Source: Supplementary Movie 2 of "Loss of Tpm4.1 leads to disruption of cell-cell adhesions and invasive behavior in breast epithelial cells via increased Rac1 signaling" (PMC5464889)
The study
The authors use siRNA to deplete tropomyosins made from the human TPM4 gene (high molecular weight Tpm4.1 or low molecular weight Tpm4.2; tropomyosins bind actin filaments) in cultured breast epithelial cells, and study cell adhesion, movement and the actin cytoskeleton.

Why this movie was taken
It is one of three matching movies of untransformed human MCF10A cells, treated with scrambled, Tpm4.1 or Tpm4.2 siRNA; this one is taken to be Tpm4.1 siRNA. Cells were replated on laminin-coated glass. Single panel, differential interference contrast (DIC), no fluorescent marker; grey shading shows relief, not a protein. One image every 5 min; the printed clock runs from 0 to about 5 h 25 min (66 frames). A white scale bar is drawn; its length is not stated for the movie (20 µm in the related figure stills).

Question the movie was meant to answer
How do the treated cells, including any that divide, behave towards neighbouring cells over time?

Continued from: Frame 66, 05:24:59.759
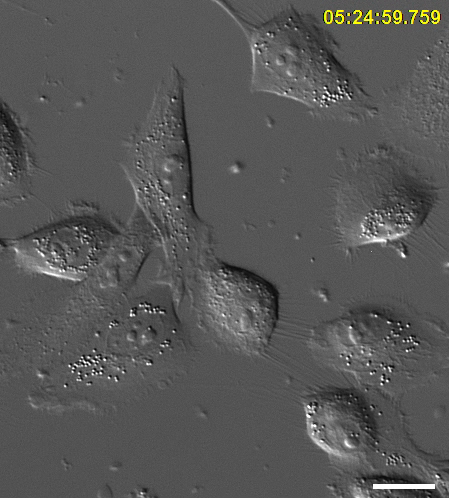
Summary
MCF10A cells crawl on laminin by coupling actin-driven protrusion to rear contraction, while junctions transmit that tension between neighbours. In this sparse culture, most contacts followed to their end were temporary. Initial chains stretched, thinned and parted. The chain junction bore load for over an hour before failing at 1:40 with a fast recoil, and its partner lost a second contact by 1:50. Two cells rounded and divided, at about 1:05-1:10 and 1:15-1:20, each furrow closing within roughly 5-10 min. The daughters re-spread on laminin, one only by 2:20, and then crawled apart. Thin or cord-like links joined the sisters until about 2:50-3:00 in one pair and 3:35-3:40 in the other. From about 4:00 a loose cluster formed, but a cell that had crept in from the field's edge left the triangular sister by 4:50, rejoined her around 5:00 and recoiled by 5:25. Protrusion, contraction and cytokinesis all worked; their molecular drivers are inferred, since DIC shows none.

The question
The treated cells meet neighbours readily but seldom keep them: contacts narrow under tension and fail within minutes to hours (0:55, 1:40, 1:50, 2:10, 4:50, 5:25). A few persist: the elongated cell keeps its left neighbour from about 3:00 and the middle cell's left daughter from about 3:50, both to the end. Both divisions complete cleavage, and the daughters separate (about 3:00 and 3:40).

The paper's scrambled-siRNA movie looks more cohesive. Its largest connected patch holds on average 97-100% of the cell-covered area, against 65-97% here depending on the detection threshold; the Tpm4.2 movie holds 99-100%. One control contact also tears late, and the sisters of the control's early division lose their shared border after a little over two hours, but only as a group member moves between them; both stay in the group. So sisters parting is not by itself the difference; leaving neighbours altogether is. Weak or short-lived cohesion after Tpm4.1 loss fits this, and in MCF10A cells loss of a related tropomyosin, Tpm2.1, disperses E-cadherin at contacts (PMC5707015). But this is one field per treatment, the control was already clustered at the start, the treatment here is inferred from file order, and DIC cannot tell cadherin junctions from lamellar overlap.

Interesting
First, the sister cells stay linked for about 90-100 and 150 min after furrowing. These links may be cytokinetic bridges. In HeLa cells, daughters pulling on the bridge delay abscission, and low density does so too (PMC9730121), so sisters that crawl apart without neighbours might keep bridges longer. I am fairly sure of the links but unsure of their identity. Live tubulin and CHMP4B imaging, with E-cadherin labelling, would separate bridges from junctions.

Second, sisters re-adhere unequally. The first division's raised daughter flattens about 70 min after furrowing, well after her sister. A tilted spindle could leave one daughter with fewer laminin attachments. The delay is clear; the cause is a guess. Confocal imaging of spindle angle, paxillin and active integrin in many divisions, with controls, would test it.

Third, contact losses may cascade: the chain partner loses its second contact within 10 min of the first rupture. Load may have shifted to the remaining junction. One sequence gives low confidence, because independent migration could explain it. Laser-cutting one junction while measuring traction forces and E-cadherin at the next would test this.

